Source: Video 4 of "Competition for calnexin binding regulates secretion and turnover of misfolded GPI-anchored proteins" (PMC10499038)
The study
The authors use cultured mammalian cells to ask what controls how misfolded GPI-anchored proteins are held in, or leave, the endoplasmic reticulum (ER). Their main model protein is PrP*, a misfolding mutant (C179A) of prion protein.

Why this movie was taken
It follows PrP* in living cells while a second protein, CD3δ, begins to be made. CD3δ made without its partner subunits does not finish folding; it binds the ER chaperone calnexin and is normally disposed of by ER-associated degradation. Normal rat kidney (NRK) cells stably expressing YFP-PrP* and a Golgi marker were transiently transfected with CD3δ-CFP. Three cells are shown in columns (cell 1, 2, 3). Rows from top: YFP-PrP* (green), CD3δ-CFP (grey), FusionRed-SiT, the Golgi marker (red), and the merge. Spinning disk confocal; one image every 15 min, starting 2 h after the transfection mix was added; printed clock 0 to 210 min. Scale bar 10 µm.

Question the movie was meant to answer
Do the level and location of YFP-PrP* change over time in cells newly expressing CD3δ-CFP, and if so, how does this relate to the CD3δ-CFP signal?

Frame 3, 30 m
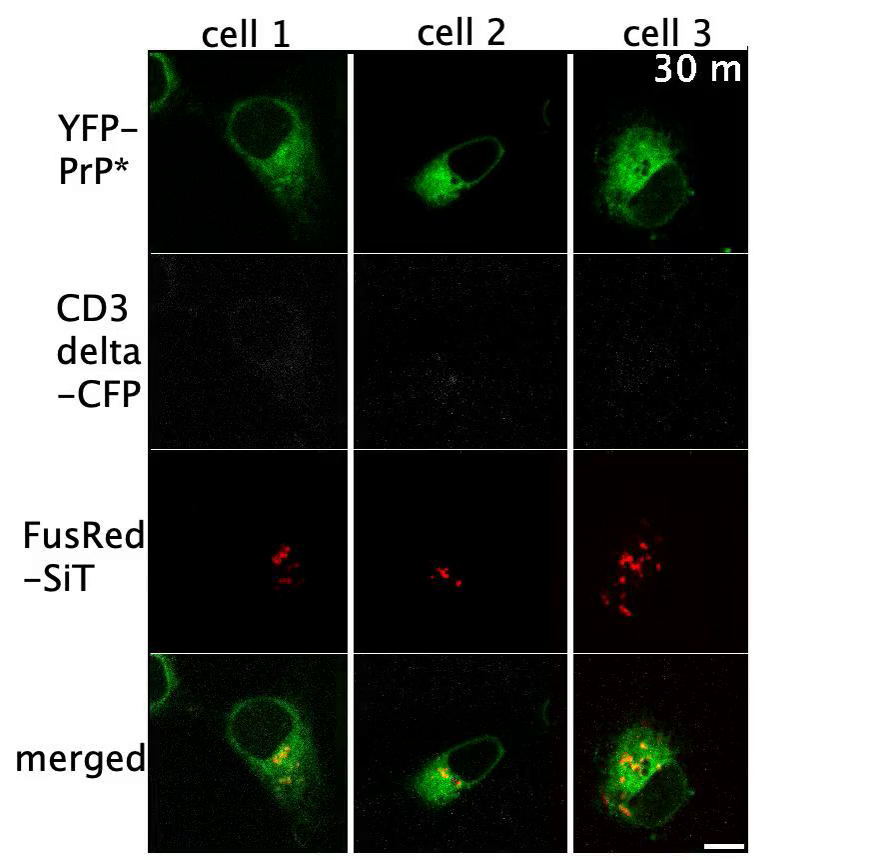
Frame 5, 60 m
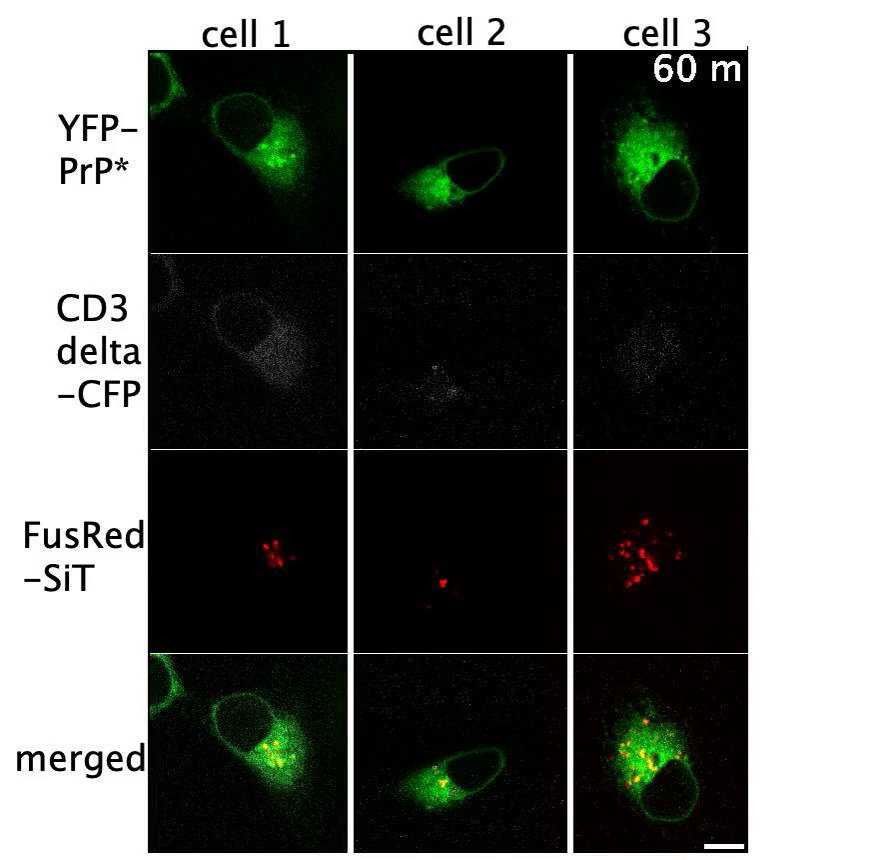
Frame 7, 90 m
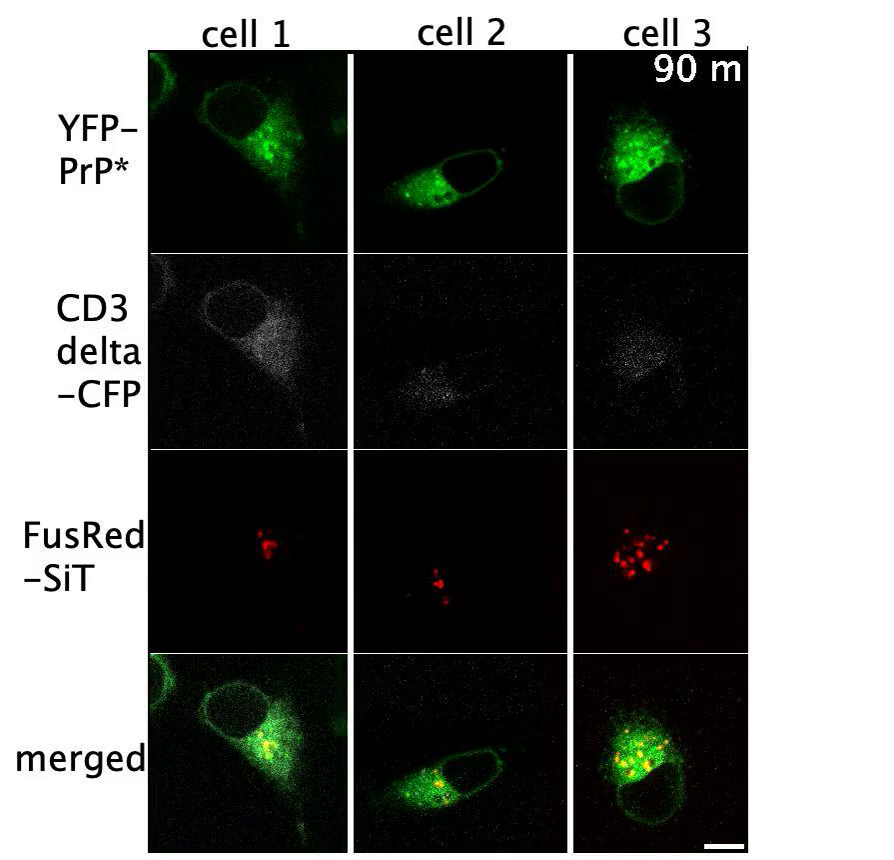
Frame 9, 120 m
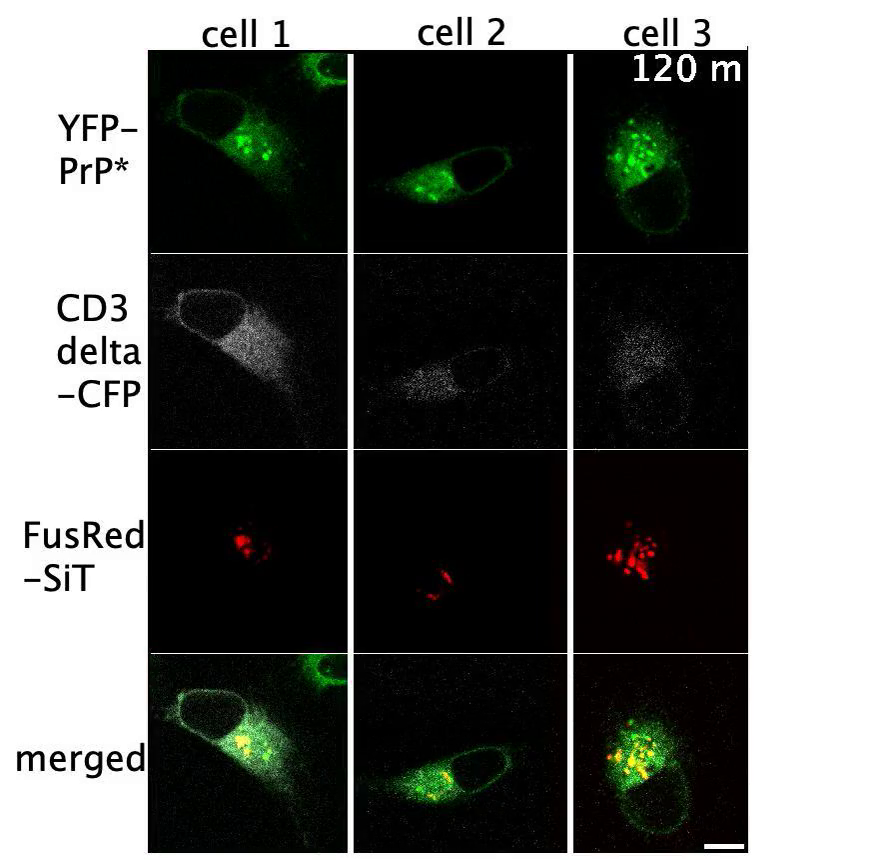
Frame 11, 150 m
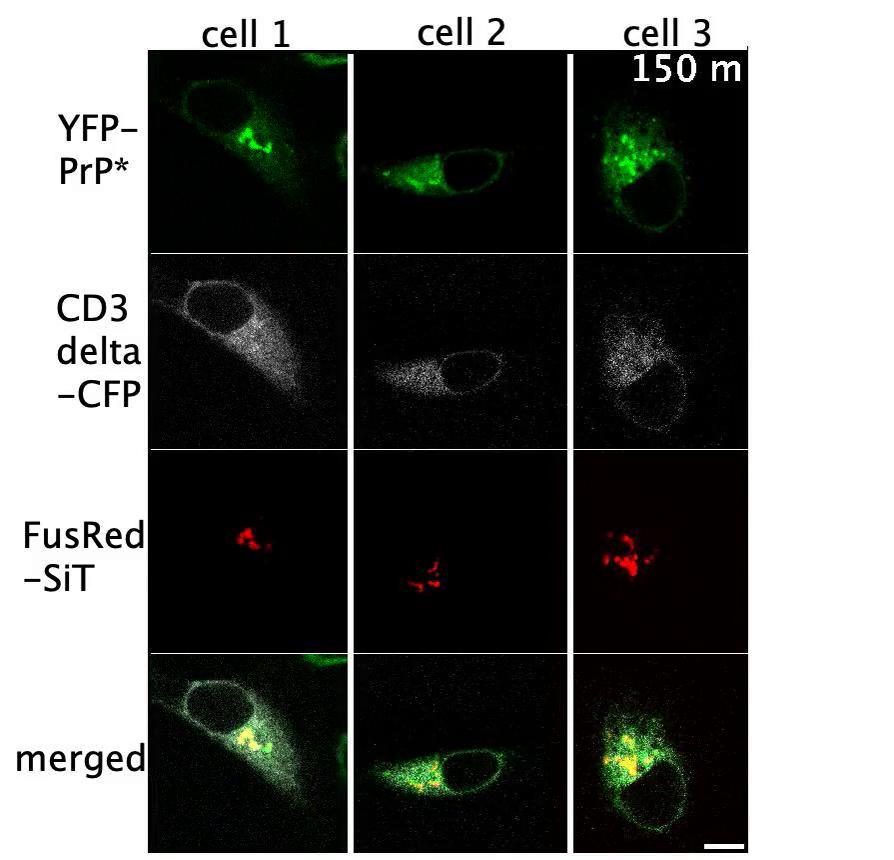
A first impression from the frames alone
PrP* moves to the Golgi at very low CD3δ, and onset does not follow visible CD3δ level. In cell 2, PrP* becomes brighter than the adjoining ER at its main Golgi element by 45 to 60 min, when CD3δ-CFP is only a weak signal. Cell 3 has a similar faint CD3δ signal at 60 min without such enrichment. By 120 min both cells show Golgi patches although their displayed CD3δ is well below cell 1's. Inference: PrP* retention may be close to saturation and differ between cells, so a small new client load tips it. CFP may also mature after the protein has already engaged chaperones, so visible CD3δ would lag functional CD3δ. A transfection effect independent of CD3δ is a third option.

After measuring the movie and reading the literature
Prion protein release keeps time, not CD3δ brightness
In all three cells filmed, the misfolded prion protein starts its sustained departure from the ER at about 90 to 105 minutes although the displayed CD3δ signal then differs two- to threefold, but the movie cannot say whether the cells really differ in how much CD3δ they tolerate.

The tests needed to name a cause cannot be run here: calibrated CD3δ, calnexin level, a pre-transfection baseline, a faster tag, and mock cells at 1 h. What follows concerns three cells.

PrP* begins a sustained departure from the ER at about the same clock time in 3 of 3 cells: mean ER signal drops below 90% of its early level from 105, 105 and 90 min. Displayed CD3δ-CFP is then 59, 26 and 18 grey levels. The local match between PrP* and the Golgi marker is sustained above 0.5 from 105 min in all three. So the reader's statement that onset does not follow visible CD3δ level holds in display units. A summed ER measure puts onset earlier, at 75-90 min, in cells 2 and 3, which strengthens the mismatch.

The claim of an early shift in cell 2 holds only weakly. Its Golgi/ER ratio rises from 0.98 to 1.68 by 75 min, but at 45 min it is no higher than misplaced masks give and at 60-75 min only just. It is not special: cell 1 is at 1.86-2.00 by 15-30 min with almost no visible CD3δ, and cell 3 starts above 1. Basal export could explain this, yet resting cells in Figs 2 and 5 show little Golgi enrichment by eye, and cell 2 started with none. That part stays open.

Why onset should follow time rather than brightness is untested. The panels seem to be on different display gains, since CFP noise differs about 2.5-fold. Correcting for it enlarges the mismatch, provided exposure was equal. This counts against dismissing the effect as display scaling. A real difference in retention capacity is therefore possible, but so are unequal exposure, different PrP* load and delayed CFP maturation. The paper's lag of about 100 min, with its own suggestion of buffering, argues against retention poised so that any trace tips it. A transfection-only trigger is unlikely: the CFP-KDEL cell keeps PrP* in the ER at 2 and 4 h, and untransfected neighbours keep it too.

The paper plots these cells in Fig 9A, each normalised to its own maximum, so timing is in print and the absolute comparison is not. Release on saturation of folding capacity is known. What remains new is a two- to threefold spread in displayed CD3δ at onset, in three cells, without calibration. No other movie contains CD3δ.

Verdict: timing mismatch seen, early shift weak, mechanism undecided. Raw, commonly scaled CFP from many cells imaged before and after induction would decide it.

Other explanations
1. Cells differ in spare retention capacity and a small load tips some (reader's first idea). For: ER loss starts at displayed CFP 18-26 in cells 2 and 3 vs 59 in cell 1; ratio about 4-8 after noise correction. Against: cell 1 has early Golgi enrichment at CFP 4-7; the lag suggests buffering, as the paper's Discussion says. About 20%.
2. A common clock-time trigger independent of CD3δ (transfection, imaging). For: 3 of 3 cells synchronous within about 15-30 min. Against: CFP-KDEL cell keeps PrP* in the ER at 2 and 4 h (Fig 7B, 1 cell), untransfected neighbours in Fig 7G-I keep it. About 12%.
3. Basal export alone explains the early (0-75 min) enrichment. For: constitutive export is known. Against: at 0 min in the CER-GalT cells of Figs 2 and 5A (7 cells, by eye) Golgi enrichment is weak or absent, and cell 2 starts at 0.98. About 10% as the whole explanation.
4. Geometry or focus: thick juxtanuclear ER and few Golgi pixels in cell 2. Shift-null reaches 1.4-1.5, enough to cover 45 min but not the 105 min step. About 8%.
CFP maturation as a separate cause is untested and is included in the leading explanation.

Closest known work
PMC10499038 (source, opened) is nearest: same cells, release, lag and buffering question. Left over: displayed CD3δ at onset differs 2-3 fold between cells; not stated or plotted there.
PMC4121523 (opened, passages): misfolded GPI proteins leave when ER folding capacity is saturated; constitutive export; new PrP* expression triggers release, then adaptation. Same principle; no CD3δ dose per cell.
PMC12052135 (opened, passages): TMED9 in this clearance; no CD3δ threshold in passages found.
PMC3132718 (not opened, abstract): liposome carriers induce an Hspa1b promoter; bears only on the transfection rival.

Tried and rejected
My first version said onset does not mismatch CD3δ because local correlation first passes 0.5 at CFP about 25 in all three cells. That used a single 60 min frame in cell 1 which fell back to 0.37; requiring two frames gives 105 min and CFP 59, so it is withdrawn. 'Early enrichment is basal' was also weakened by Figs 2 and 5. Shift-null has few valid placements in cells 2 and 3, hence the correlation null, which recovers obvious late cases at 0.5-0.75. The first script printed nothing. Cell 1's neighbour moves and shows CFP, so it is no control. Searches 28-32 and 37 found no direct test.

